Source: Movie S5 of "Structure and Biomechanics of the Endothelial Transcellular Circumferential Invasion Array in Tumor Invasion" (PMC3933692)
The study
The authors film MDA-MB231 breast cancer cells crossing a monolayer of human umbilical vein endothelial cells (HUVEC) in culture, and study the endothelial actin-myosin fibers using live imaging, photobleaching, super-resolution and electron microscopy, and laser cutting of single fibers.

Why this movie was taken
It is the resting-cell comparison for ablations done at invasion sites. No cancer cell is invading here. The HUVEC expresses GFP-RLC (green), a fluorescent myosin II regulatory light chain that marks myosin, including that in stress fibers. A single stress fiber is targeted with a 405 nm laser (full power for 2 s in the methods) on a confocal microscope with a 100x objective. The white arrowhead, labelled "Ablation" in the first frame, marks the targeted point. There is one panel. The printed clock (h:mm:ss) runs from 0:00:00 to 0:11:12 over 29 frames, about 24 s apart on average. No scale bar is visible in the frames.

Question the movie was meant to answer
In an endothelial cell that is not being invaded, what happens to the targeted stress fiber and to the fibers around it after laser ablation?

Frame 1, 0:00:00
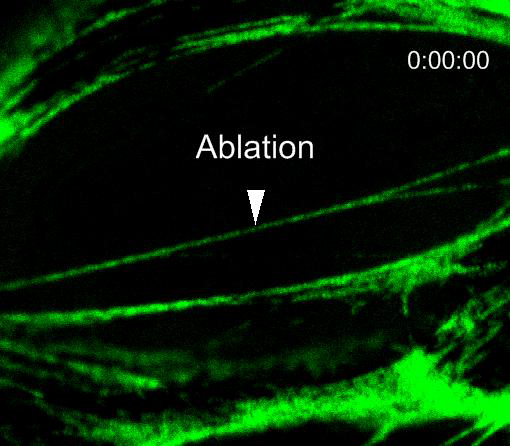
This endothelial cell carries its internal tension on stress fibers, bundles of actin filaments cross-linked by alpha-actinin and pulled together by myosin II. GFP-RLC labels the myosin, so actin and the adhesions go unseen here. In adherent cells generally, such bundles are anchored at focal adhesions or joined to other fibers, and myosin keeps them stressed even when their length is steady. Cutting one tests that stored tension: a loaded fiber should part and its ends recoil, while neighbors show whether they were mechanically coupled to it and take up the load.

The cell is at rest, with no tumor cell pressing on it, and the target still looks intact. The fiber runs thin, continuous and nearly straight under the arrowhead, as expected of a cable under tension, and splits toward one end into two strands, so its load may be shared between two anchorages. Beside it lies a thicker, gently curved bundle whose fringe of myosin-rich mesh sends a short branch toward a dense myosin mass, suggesting a connected network. Curved bundles on the opposite side probably follow the cell margin. The nearly signal-free area between them and the target has few myosin fibers in this focal plane, and may overlie the nucleus.

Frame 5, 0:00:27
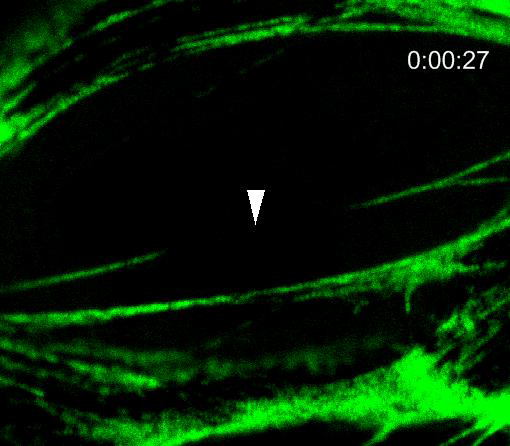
The targeted stress fiber was under tension and has been severed: intact at 0:00:02, it is parted by 0:00:07, and its two ends keep pulling away from the cut along the fiber's own line. Bleaching alone would not widen the gap like this, nor carry the fork between the two strands away from the cut, as happens here. The fork's shift shows that myosin-bearing material well back from the cut moves too, so the fiber is shortening along its length, not merely losing its tips.

A passive elastic recoil would slow steadily, yet the gap grows more from 0:00:17 to 0:00:27 than in the previous ten seconds. That probably means myosin still contracts the stubs, perhaps with lateral tethers giving way. Both stubs stay fairly straight, consistent with contraction rather than slack collapse.

The thicker neighboring bundle barely moves and stays continuous, so any mechanical coupling to the cut fiber is too weak to show here, though its load could change without visible movement.

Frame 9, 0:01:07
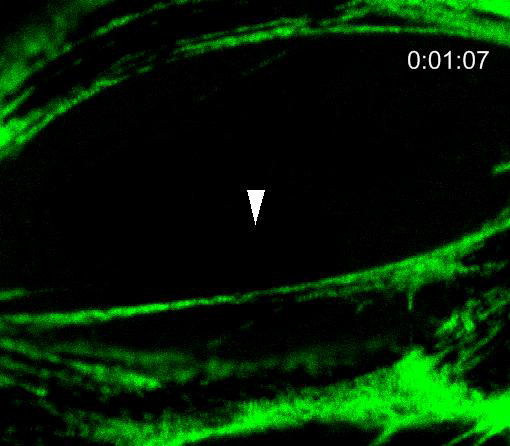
The severed stress fiber retracts fastest early in this interval and only then runs down. Both stubs cover more ground between 0:00:27 and 0:00:37 than in any earlier ten seconds, and after 0:00:47 each ten-second step shrinks by roughly half. Severed fibers elsewhere are usually described by a passive viscoelastic curve that slows from the start (PMC4559901). A build-up over half a minute therefore suggests that side tethers or surviving unlabeled filaments gave way in turn, or that myosin went on contracting the stubs; the later slowing fits either.

Both stubs brighten as they shorten, and the segment between the forked stub's tip and its fork halves in 20 s before the fork leaves the view. GFP-RLC myosin is probably being packed into less length, which favors contraction over loss from the tip, although strands zipping together at the fork may contribute. The opposite stub draws a faint thread back ahead of its bright end, probably a frayed tip. Both tips also swing one to two fiber widths toward the thicker neighbor, perhaps because links on that side still hold them.

The neighbor and the opposite curved bundles hold their shape apart from very slight shifts, so the wider myosin network remains stable without this fiber.

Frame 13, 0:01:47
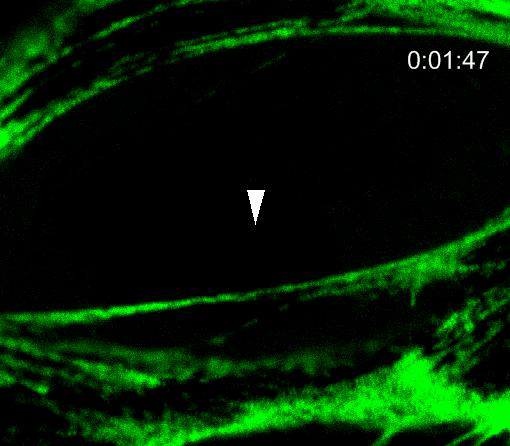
The severed stress fiber keeps shortening toward its anchorages until both stubs leave the field. The forked-side stub is out of view by 0:01:17. The opposite stub takes until about 0:01:37, still slowing as it goes, so any final plateau can no longer be measured here. Its faint frayed tip draws back with it, leaving nothing visible along the old path. Continued retraction about a minute and a half after the cut fits viscous relaxation with probable active myosin contraction.

No myosin-bearing fiber re-forms across the gap, so the cell has made no visible repair. The thicker neighbor stays continuous and taut, with only slight local shifts toward its fringe and a somewhat shorter side branch. These could be ordinary remodeling or small focus changes, so they are weak evidence for load transfer. The curved bundles opposite nearly hold their places.

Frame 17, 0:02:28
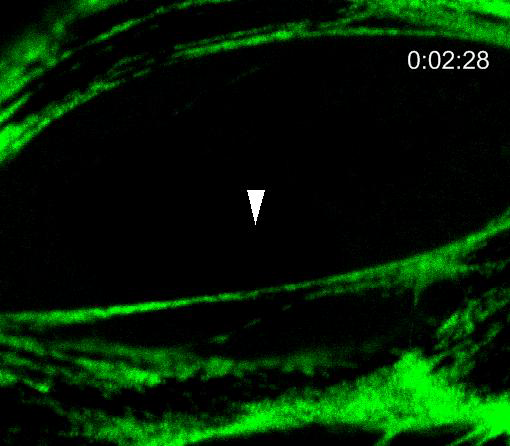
The endothelial cell makes no visible attempt to replace its severed stress fiber, while the fibers left behind go on changing. No myosin-bearing fiber bridges the cut, and neither stub re-enters the view. A replacement would need new actin assembly and myosin recruitment; actin assembling without myosin would be invisible here.

The thicker neighbor stays continuous and keeps its curve. Its thinnest stretch keeps losing GFP-RLC signal while the flank away from the fringe does not, and myosin marks on the stretch creep toward the fringe. This is probably a slow local loss or stretching of myosin there, although the fringe dims as well and bleaching may contribute. Its side branch nearly holds its length, and a very faint thread still spans from its tip to the dense myosin mass.

The sharpest movement is in a faint, broken strand beside the opposite curved bundles. After barely drifting, both of its visible pieces jump together along the strand's own line between 0:01:57 and 0:02:07, then slide on more slowly with their spacing preserved. The strand was probably released from a hold on its trailing side, or pulled by an out-of-view contractile end; a link to the ablation is unproven. The curved bundles do not jump with it.

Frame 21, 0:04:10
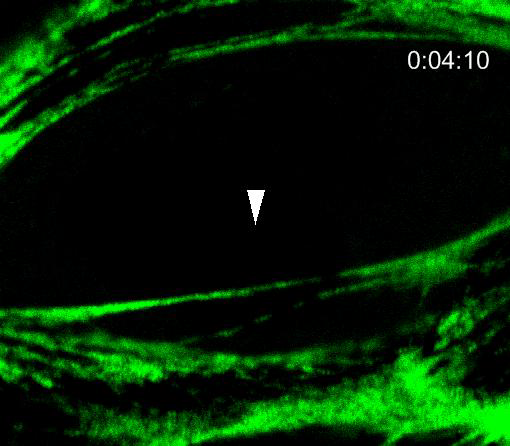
The thicker neighboring bundle gives way locally at its thinnest stretch. Between 0:02:40 and 0:03:10 a myosin-free gap appears there, and the myosin marks on its two sides shift apart together; those away from the fringe reverse their earlier creep toward it. The gap then widens only slowly. Opposed movement of the flanks shows that the stretch has lengthened, so GFP-RLC loss or bleaching alone cannot explain it. Probably the myosin-rich ends stretched a weak link between them.

The step is far smaller than the cut fiber's recoil, and the two sides stay straight and in line, so unlabeled actin and alpha-actinin may still bridge the gap. It resembles the strain events that arise spontaneously in fibroblast stress fibers, where a short stretch thins and lengthens, mostly in under a minute (PMC3749209).

Beneath it, the separate myosin clusters of a fine strand move together toward the fringe, faster than before, suggesting a shared pull. The fringe's side branch shortens, and its faint link is no longer visible.

Load shifted from the severed fiber could have caused the yielding, but spontaneous remodeling could too; the roughly three-minute delay does not decide it.

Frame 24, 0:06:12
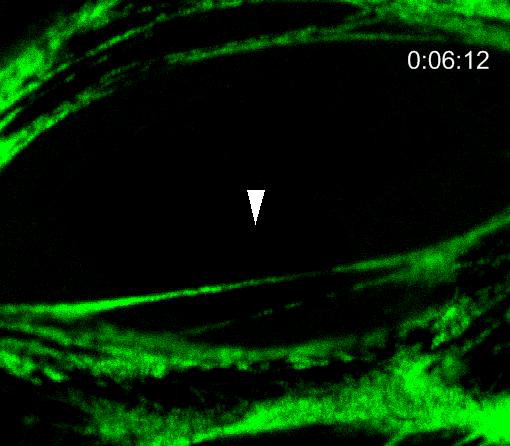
The thicker neighboring bundle yields a little further, then starts to restore its weak stretch without parting. The myosin-poor gap still widens to about 0:05:12; by 0:06:12 faint GFP-RLC reaches into it, mostly from the side away from the fringe, although the myosin marks flanking it keep moving apart. The bundle also straightens and shifts toward the space the cut fiber occupied, while the opposite bundles creep inward much less. A parted cable would recoil, so unlabeled actin probably kept carrying tension across the gap as myosin was redistributed or recruited there.

Contraction continues in the regions flanking it. Myosin at the far end packs into a shorter, denser wedge. On the other side, the fringe becomes more compact, absorbs its side branch and draws in its lower strand. The fine strand's clusters keep sliding toward that fringe with roughly preserved spacing, suggesting a sustained pull.

Load transfer from the severed fiber remains possible, but ordinary remodeling would look similar. No replacement fiber forms at the cut.

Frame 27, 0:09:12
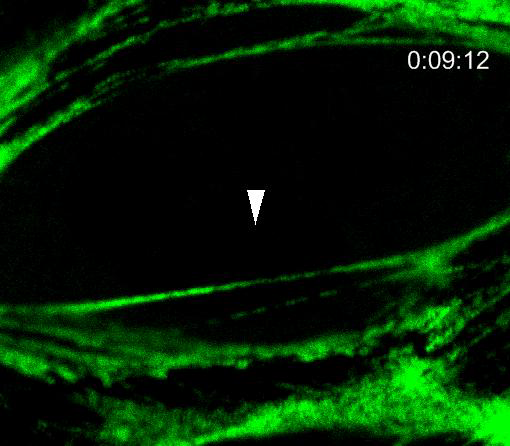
The thicker neighboring bundle largely refills its weak stretch and now runs straight, with only a thin, faint link at the former gap. Its myosin-poor gap fills with a faint, beaded line of GFP-RLC while the flanking myosin does not slide in to close it: a notch on the far side keeps drifting away from the gap, and the fringe-side tip hardly moves. This favors new myosin filaments assembling on actin that persisted there, although unlabeled actin cannot be checked.

The far-end wedge thins and dims as brightness becomes more even along the bundle, so its earlier packing was temporary. Myosin may be dispersing there, but the adjacent mesh dims too, so bleaching or defocus may contribute.

The fine strand's clusters keep gliding toward the fringe, and its trailing end pulls clear of the lower mesh. The mesh slides the same way while the myosin clump on the other side drifts toward it, and diffuse myosin gathers between them and the fringe. This convergence suggests a contractile zone forming beneath the fringe, though some of that signal may have come into focus. The opposite bundles continue the slow inward creep they have shown since the first minute, perhaps as tension rebalances. The cut fiber is still not replaced.

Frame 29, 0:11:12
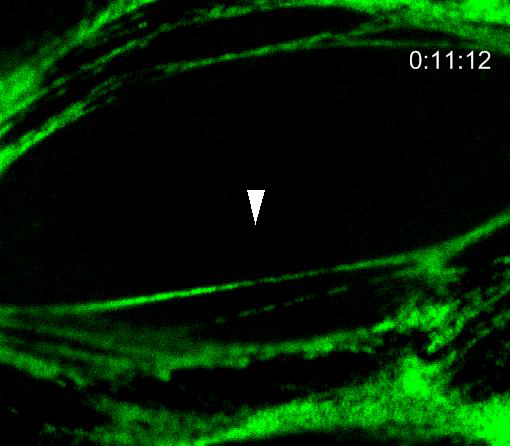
The cell ends the recording without replacing the severed stress fiber: about eleven minutes after the cut, no GFP-RLC-bearing fiber crosses its former path. Actin without myosin could still be there unseen.

The thicker neighboring bundle stays straight and continuous, so its mended stretch is holding. That stretch remains thinner, dimmer and beaded, probably with less myosin than its flanks.

Contractile transport beneath it continues but slows. The fine strand's clusters advance together toward the fringe with nearly constant spacing, and the myosin mesh below shifts the same way, while the clump on the other side has almost stopped. Diffuse myosin keeps building up between mesh and fringe, and the cleft between the mesh and the denser mass beneath widens as that mass draws back or dims. Movement of mesh and strand together suggests regional contraction or cortical flow rather than a pull on one strand. The opposite bundles still creep slightly inward.

Overall, the cut fiber clearly stored tension, while the surrounding network remodeled but did not collapse. Without an uncut control, load transfer remains only one possible cause of that remodeling.

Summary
The endothelial cell stores tension in actin bundles pulled by myosin II, which GFP-RLC reports; actin and adhesions are unlabeled. The target fiber, intact at 0:00:02, was severed by 0:00:07. Both stubs retracted faster and faster to a peak at about 0:00:27–0:00:47, then slowed and left view by about 0:01:17 and 0:01:37. They brightened as they shortened, and the fork far from the cut moved too, so the fiber shortened along its length, probably through elastic release plus myosin contraction.

The thicker neighbor barely moved at first, though its thinnest stretch dimmed. Between 0:02:40 and 0:03:10 this stretch suddenly lost its myosin as its flanks shifted apart, then widened slowly to about 0:05:12. The bundle stayed in line without the cut fiber's large recoil, so actin probably still bridged it. Myosin was returning by 0:06:12 and spanned the stretch thinly by 0:09:12, still beaded at 0:11:12. Myosin clusters beneath glided toward the fringe, and the opposite bundles crept slowly inward from about the first minute. No myosin-bearing replacement crossed the cut.

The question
The movie answers partly. It is clear about the target: the fiber parts, retracts for at least a minute and a half, and is not replaced by a myosin-bearing fiber within eleven minutes. In the study's two ablation movies at invasion sites, by contrast, a myosin line re-forms along the tumor cell's border within several minutes, though these are single examples. The final stub lengths and anchorages lie outside the view. The surrounding fibers neither recoil nor collapse at once (0:00:27–0:02:28), so no strong immediate coupling is visible. Later the neighbor yields locally and regains myosin, straightens and shifts toward the vacated space (0:03:10–0:11:12). Whether the ablation caused this is unresolved: it is one cell, with no uncut control and almost no pre-cut record.

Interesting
First, the neighbor's weak stretch lengthened abruptly, then refilled. This resembles the spontaneous strain events of fibroblast stress fibers, which zyxin and paxillin help repair (PMC3749209). I am confident of the gap and its sudden opening, but unsure about actin repair. Image actin, zyxin and alpha-actinin with GFP-RLC, with mock-ablated controls and zyxin knockdown.

Second, separate myosin clusters advanced toward the fringe with nearly constant spacing, fastest at about 0:05–0:08, while mesh slid the same way, a clump beyond it drifted oppositely and myosin gathered between. They could ride a convergent cortical flow or be pulled from the fringe. The movement is clear, its cause is not. Track actin speckles, then inhibit myosin locally or cut between the strand and fringe.

Third, retraction sped up for about half a minute before slowing (0:00:07–0:00:47), unlike the steadily slowing viscoelastic curve usually fitted to cut fibers (PMC4559901). This suggests active contraction, or stepwise release of side tethers or filaments the laser spared, with moderate confidence from one cut. Repeat with faster, wider-field imaging, with and without ROCK inhibition or para-aminoblebbistatin, a photostable myosin II inhibitor (PMC4886532) whose tolerance of the 405 nm pulse would need checking.

